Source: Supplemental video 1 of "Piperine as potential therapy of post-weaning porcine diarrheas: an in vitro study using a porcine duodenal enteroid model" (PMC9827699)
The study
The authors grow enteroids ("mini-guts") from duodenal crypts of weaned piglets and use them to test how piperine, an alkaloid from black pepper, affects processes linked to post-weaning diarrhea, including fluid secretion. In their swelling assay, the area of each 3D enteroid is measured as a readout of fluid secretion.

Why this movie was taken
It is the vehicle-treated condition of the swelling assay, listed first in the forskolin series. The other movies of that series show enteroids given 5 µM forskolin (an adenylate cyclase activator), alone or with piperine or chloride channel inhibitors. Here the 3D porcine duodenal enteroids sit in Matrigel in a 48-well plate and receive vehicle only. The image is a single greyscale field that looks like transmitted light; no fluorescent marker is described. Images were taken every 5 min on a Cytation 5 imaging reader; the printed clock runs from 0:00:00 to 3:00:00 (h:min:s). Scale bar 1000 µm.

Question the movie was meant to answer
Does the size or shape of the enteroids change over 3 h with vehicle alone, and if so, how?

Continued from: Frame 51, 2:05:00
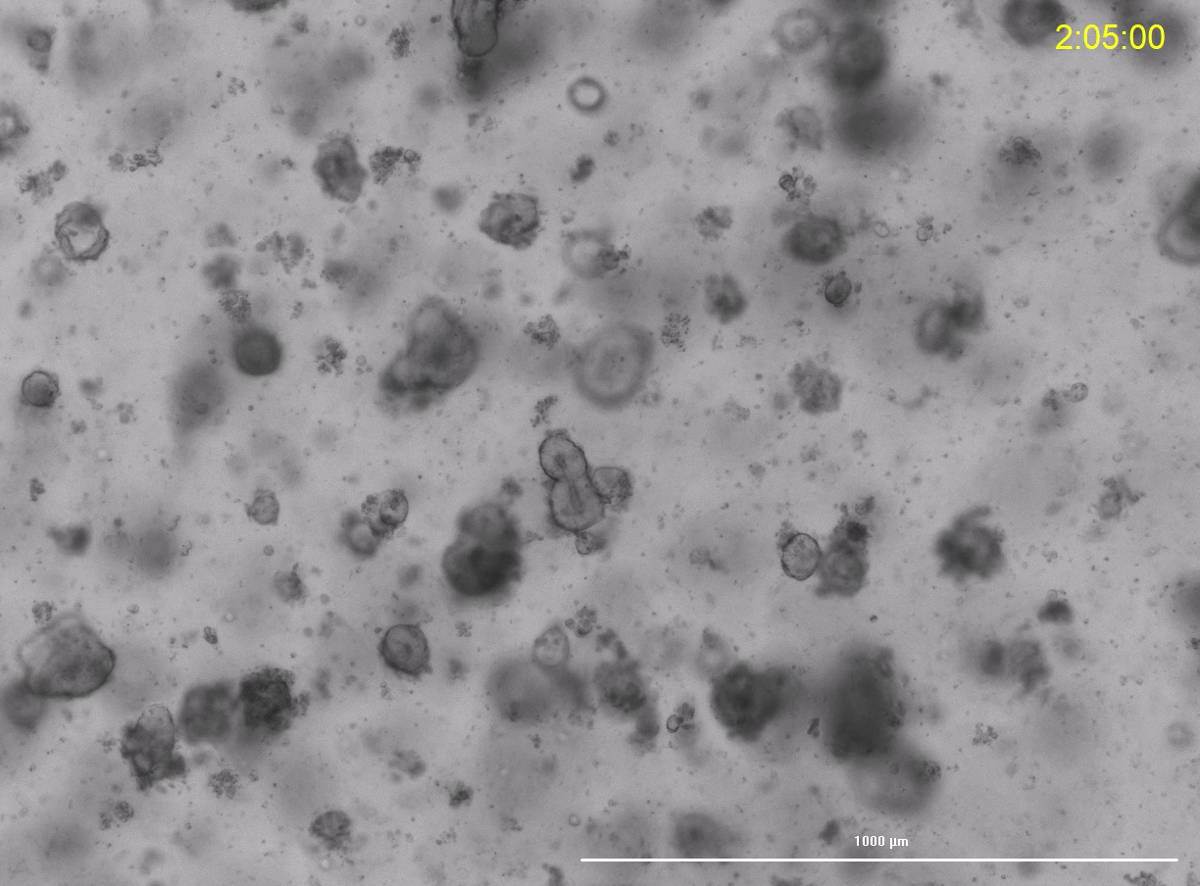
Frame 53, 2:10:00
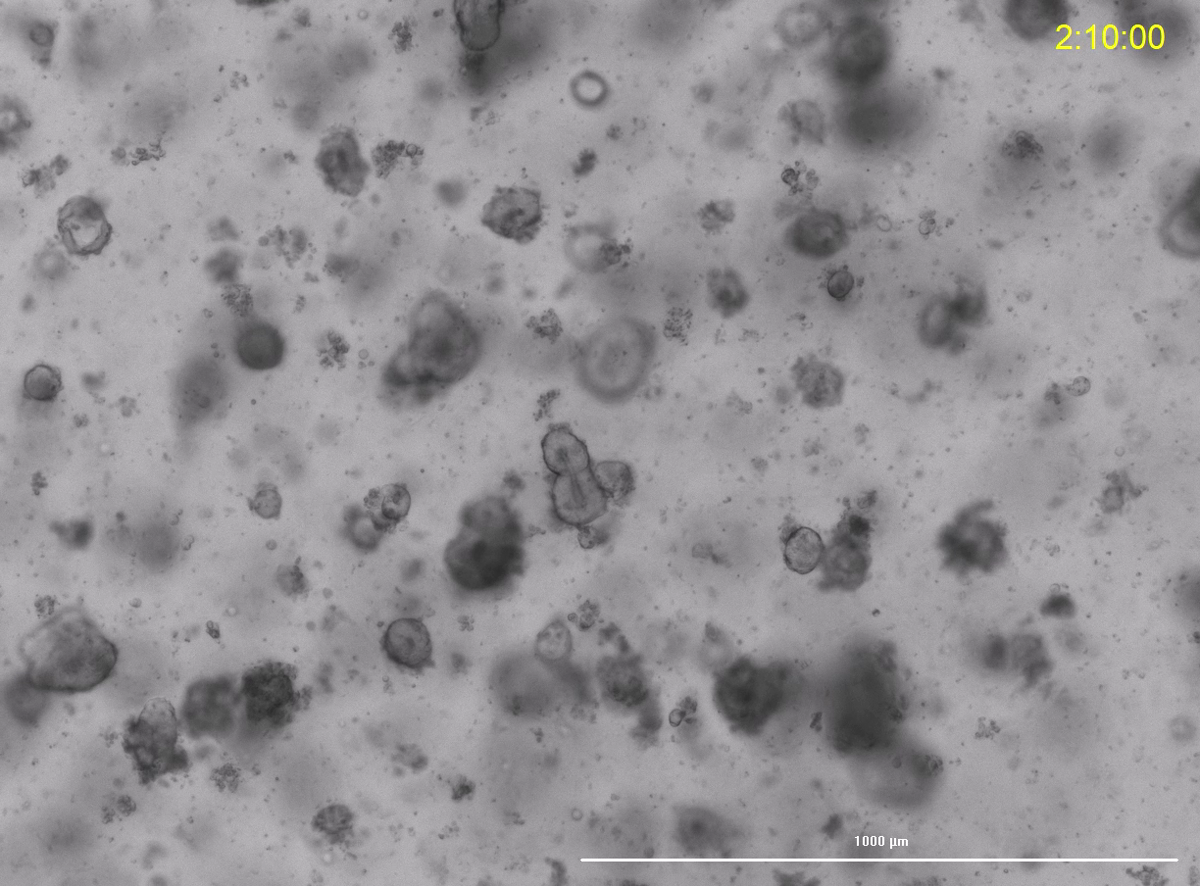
Most enteroids still neither fill nor empty by 2:10, so basal secretion remains low or matched by absorption and leak. The oval sac stays about 65 by 80 µm, the two-lobed enteroid keeps its length of roughly 175 µm and the cleft at its waist, and the largest sac keeps its one-sided bulge. The small ring-shaped sac stays near 64 µm across. The dense bodies open no lumen, and no sac bursts.

The rounded sac with the dark patch looks slightly smoother in outline, but it has not widened. A sac rounding under luminal pressure would be expected to expand as well, so a small focus change is the likelier cause. The streak in the lower lobe of the two-lobed enteroid also persists without opening, so whether it is a slit-like lumen, a fold or retained material stays unresolved.

Enteroids and debris again move together, by about 11 µm, without cell migration.

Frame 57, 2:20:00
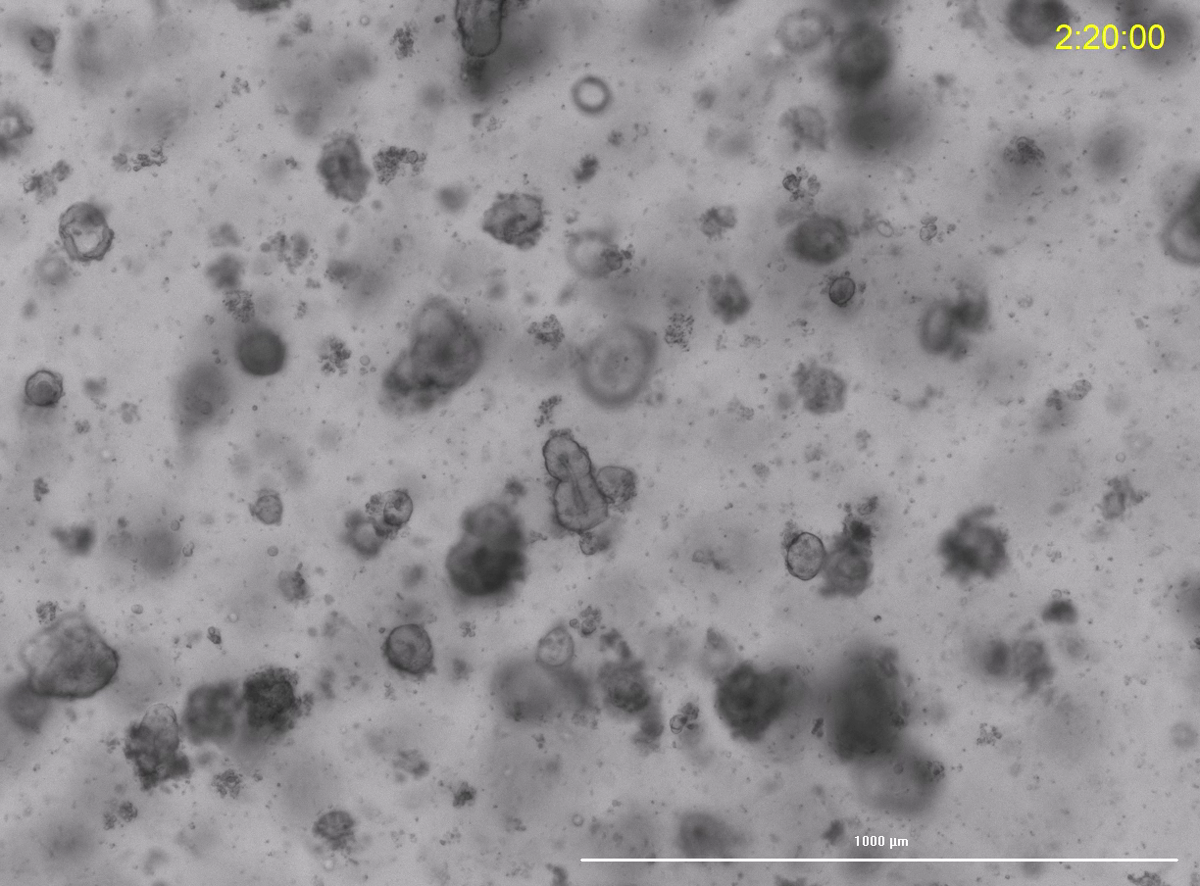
Most enteroids still neither fill nor empty by 2:20, so basal secretion stays low or is matched by absorption and leak. The oval sac remains about 65 by 80 µm, the streaks in the two-lobed enteroid do not widen, the largest sac stays near 170 µm wide and bulged on one flank, and the dense bodies open no lumen. The small ring-shaped sac has gained again, from about 64 to 67 µm since 2:10, so its slow filling continues.

Wall thickness gives a further check. One enteroid with a bright lumen, roughly 90 µm across, is enclosed by a thick, uneven wall. Filling would be expected to stretch and thin that epithelium, yet its outer outline keeps its size and its bright lumen does not open wider.

The rounded sac with the dark patch also keeps a small pointed projection on its outer edge, which neither lengthens nor retracts. It could be an early crypt-like bud or attached debris; budding usually takes many hours to days in other enteroid cultures, so its constancy here does not decide between them.

Enteroids and debris again shift together, by about 10 µm.

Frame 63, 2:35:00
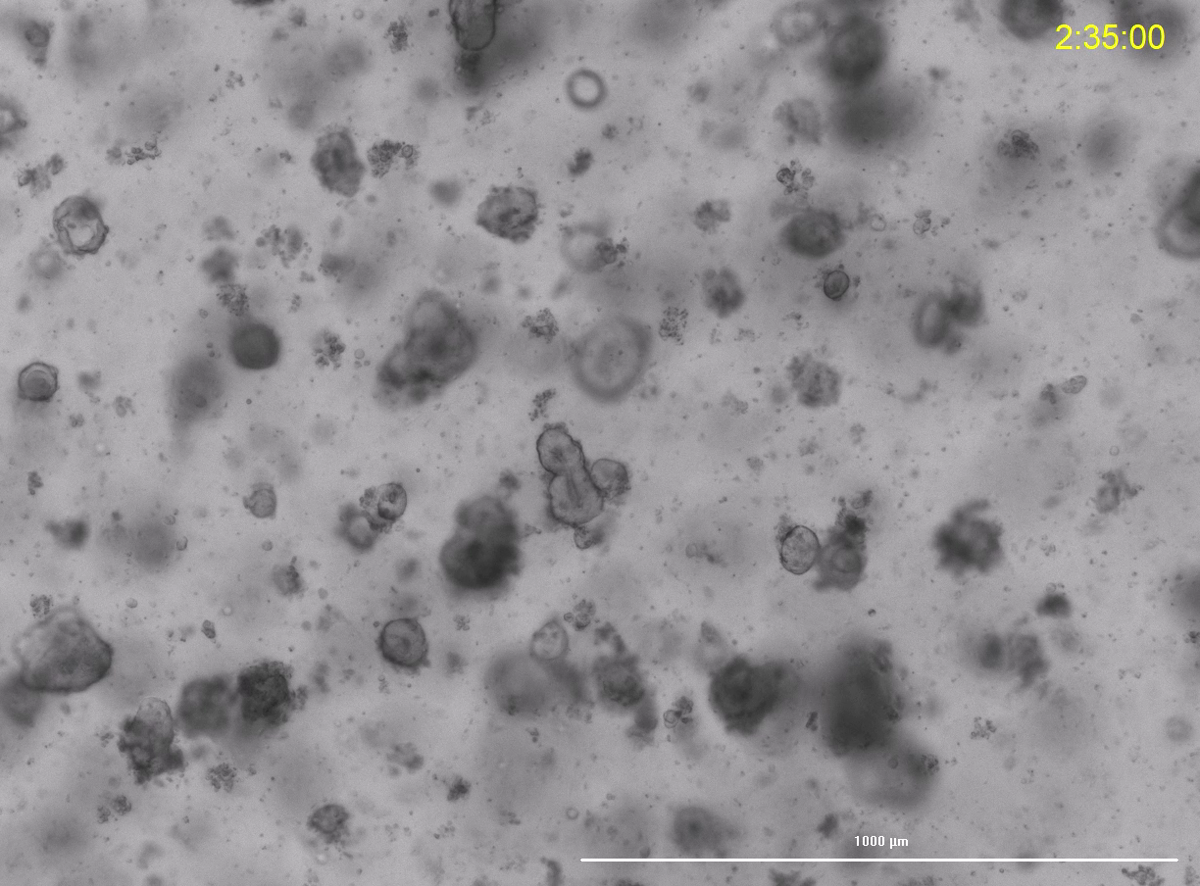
A small domed sac, close to the thick-walled enteroid with the bright lumen, swells between 2:20 and 2:35. The middle of its sharp wall goes from about 53 to 59 µm across, roughly a quarter more projected area, mostly within ten minutes, and a pale gap opens between the wall and a darker arc inside it. This fits a short bout of net fluid secretion into one lumen without added drug, or a fold of wall opening out. A change in its depth could contribute, but the wall stays sharp and nearby sacs do not widen with it.

Most other enteroids neither fill nor empty, so basal secretion stays low or matched in them. The oval sac holds its shape against its dense neighbour, and the dense bodies open no lumen. The small ring-shaped sac continues its slow gain, from about 67 to 69 µm. The two-lobed enteroid keeps its length and cleft; its streak looks a little softer but does not clearly widen.

The epithelial walls remain continuous, with no visible new shedding or collapse, so vehicle causes no obvious damage. Stable size in the others cannot distinguish a healthy epithelium at rest from one unable to secrete. The forskolin-treated wells are needed to show that enteroids from this culture can swell.

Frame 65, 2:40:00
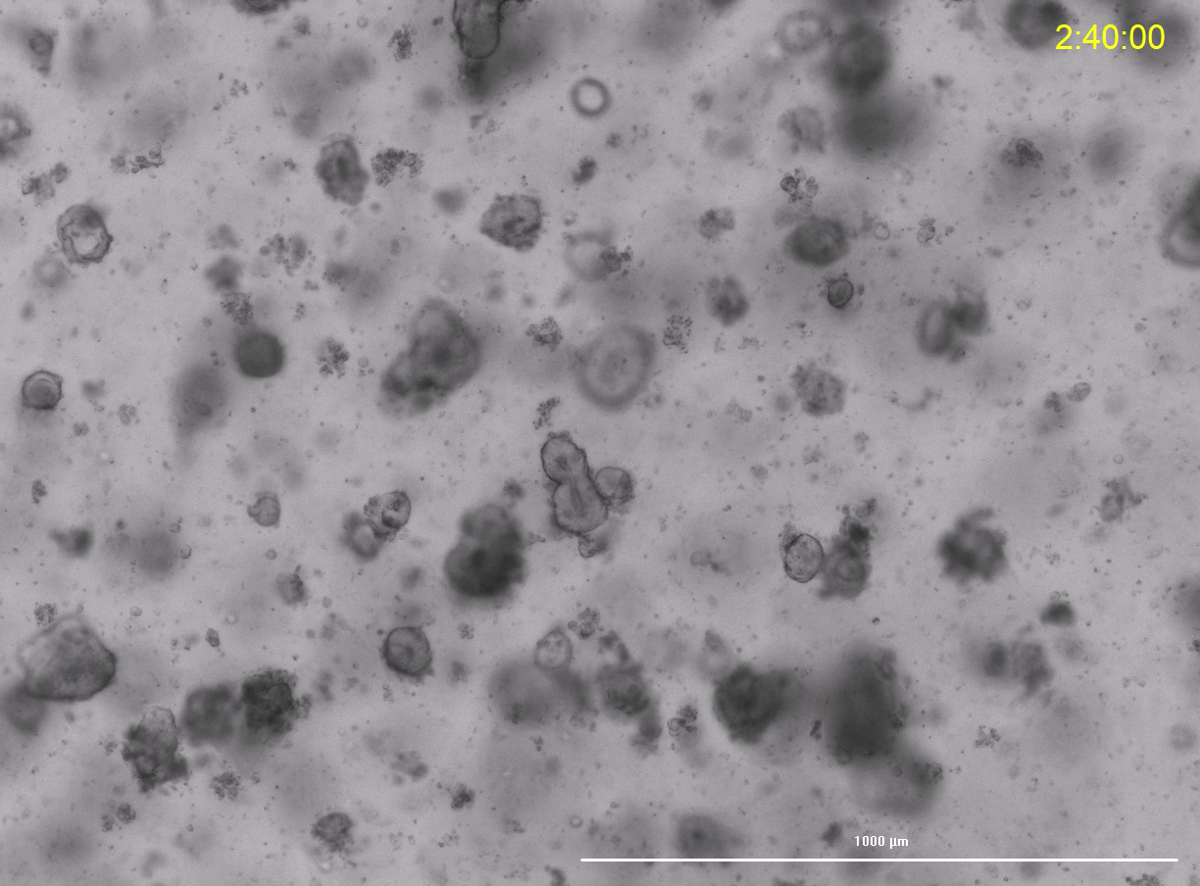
The small domed sac that swelled after 2:20 levels off by 2:40, at about 60 µm across its mid-wall, so its net filling has slowed or the wall now resists further stretch; it neither bursts nor deflates. Most other enteroids neither fill nor empty. The rounded sac with the dark patch remains about 80 µm across and keeps its small projection, the oval sac stays about 65 by 80 µm, the largest sac keeps its one-sided bulge, and the small ring-shaped sac stays near 69 µm. The two-lobed enteroid looks a little more pinched at the waist while its length holds; this is a small change in a cleft that has been present since about 1:45, and focus may account for it.

The dense, granular enteroid near the largest sac is fringed by loose round cells, probably dying cells extruded from the epithelium or debris stuck to its surface. That fringe neither visibly spreads nor thins over these five minutes, and the body does not break up, so vehicle is not causing rapid disintegration even there. Slow cell turnover could still go unnoticed.

Enteroids and debris shift together by about 16 µm, without cell migration.

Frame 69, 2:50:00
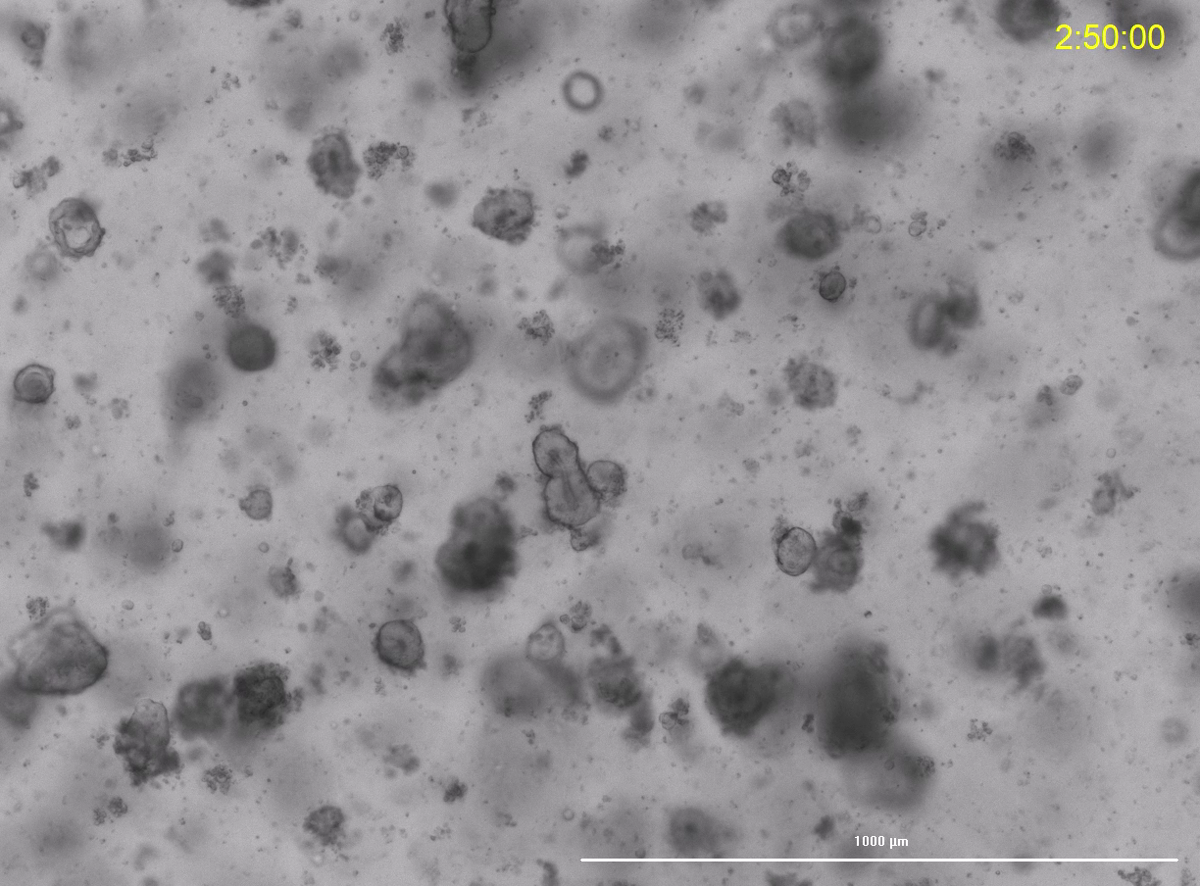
The small domed sac keeps the size it reached by 2:40, so the fluid it gained is retained behind an apparently sealed epithelium. Most other enteroids neither fill nor empty by 2:50. The oval sac stays about 65 by 80 µm, the rounded sac with the dark patch remains about 80 µm across with its projection, the small ring-shaped sac is near 69 µm, the largest sac stays just over 170 µm wide, and the dense bodies open no lumen.

The two-lobed enteroid looks slightly less pinched at its waist than at 2:40, but the cleft on one flank remains deeper than in the first hour, its length is unchanged and its streak has not widened. A neck opened by luminal pressure should come with expansion of the lobes, so this slight easing fits focus or relaxing wall tension better than filling.

The loose round cells fringing the dense, granular enteroid neither spread nor thin, so no burst of cell shedding is visible there under vehicle. Enteroids and debris shift together by about 17 µm, mostly after 2:45, without cell migration.

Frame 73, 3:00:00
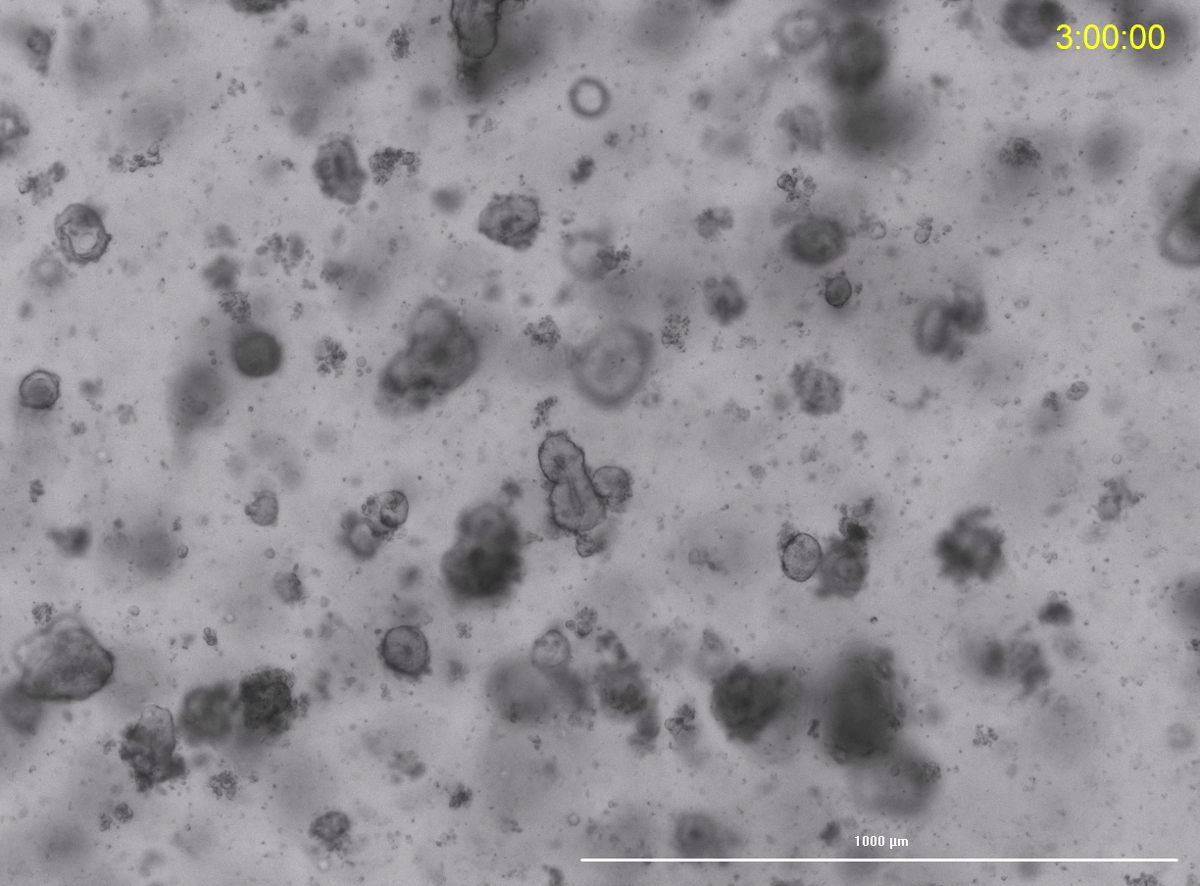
Most enteroids end the three hours without clear net filling or emptying, so basal secretion in this well is mostly low or matched by absorption and leak. From 2:50 to 3:00 the oval sac, the rounded sac with the dark patch and the dense bodies keep their outlines. The two-lobed enteroid holds its length of about 175 µm and keeps a one-sided cleft; its lower streak again looks like two parallel lines but has not opened.

Three sacs end changed. The small ring-shaped sac is about 70 µm across against 50 µm at the start, nearly double the projected area, after a slow and steady gain. The small domed sac keeps the enlargement it gained mainly after 2:20. The largest sac is about 20 µm wider than at the start, by bulging on one flank. The first two are best explained by net fluid entry into single lumens, the third by bulging or remodelling of part of the wall. For an unchanged 80 µm sac, a 4 µm detection limit puts average net filling below about 5% of volume per hour. Swelling in forskolin wells therefore has to be judged against an occasional spontaneous gain, not against zero.

Enteroids and debris shift together by about 14 µm, mostly after 2:55.

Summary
Each enteroid is a duodenal epithelial sac whose lumen volume depends on chloride-driven secretion minus absorption and leak. Without forskolin, CFTR drive should be low. From 0:00 to 3:00 most enteroids showed no clear net filling: the two-lobed enteroid stayed about 175 µm long, the sac with the dark patch and the thick-walled enteroid kept their outlines, the oval sac gained at most about 5% in area, and the dense bodies opened no clear lumen. No sac visibly burst.

Three sacs did change. The small ring-shaped sac widened steadily from about 50 µm at 0:00 to 62 µm at 1:45 and 70 µm at 3:00. A small domed sac held or shrank slightly for two hours, then gained about a quarter in projected area, mostly between 2:20 and 2:30, and kept it. The largest sac widened slowly from about 153 to 173 µm, with one flank moving and the opposite one nearly still. The two-lobed enteroid's cleft deepened by about 5 µm on one flank, mainly from 1:25 to 1:45, then eased slightly. The movement shared by the whole field stepped back and forth, as stage repositioning would produce.

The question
Vehicle alone causes no strong, population-wide swelling or collapse. Size and shape are not perfectly constant, though: a few sacs enlarge or bulge, each on its own schedule. The paper's forskolin-only movie shows what the same assay looks like when secretion is driven: sacs begin to widen by about 0:10, six followed there reached roughly 1.5 to 2.8 times their starting area by 0:30, and several later shrank and refilled. In other porcine work, duodenal spheroids also swell with the secretagogue guanylin compared with unstimulated ones, and some burst and refill (PMC8235647). So enteroids in this study's assay can secrete, and the quiet ones here are probably at rest, although this particular well was never challenged. One field cannot give the average change or separate low secretion from secretion balanced by absorption.

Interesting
1. The small ring nearly doubled its projected area while its neighbours rested. Other blurred rings in the field changed diameter by only about 5%, and its wall stayed as dark as it widened, so defocus alone is unlikely. Spontaneous secretion in one enteroid is the best guess, with moderate confidence, because it lies out of focus and drifted a few micrometres. Test with z-stacks and single-enteroid tracking, with and without CFTR or NKCC1 inhibitors, then stain for CFTR.

2. The domed sac swelled in about ten minutes after two quiet hours. This could be a brief bout of secretion, a leak resealing, or a fold opening. Moderate confidence that it enlarged, low on the cause. Test with a lumen dye to follow leak and volume together.

3. The largest sac bulged on one flank and the two-lobed enteroid formed a one-sided cleft. Local wall tension, gel resistance or a partition between two lumens could do this; low confidence on which. Test with a membrane dye in 3D, myosin inhibition, actin and ZO-1 staining, and dye injected into one lobe.

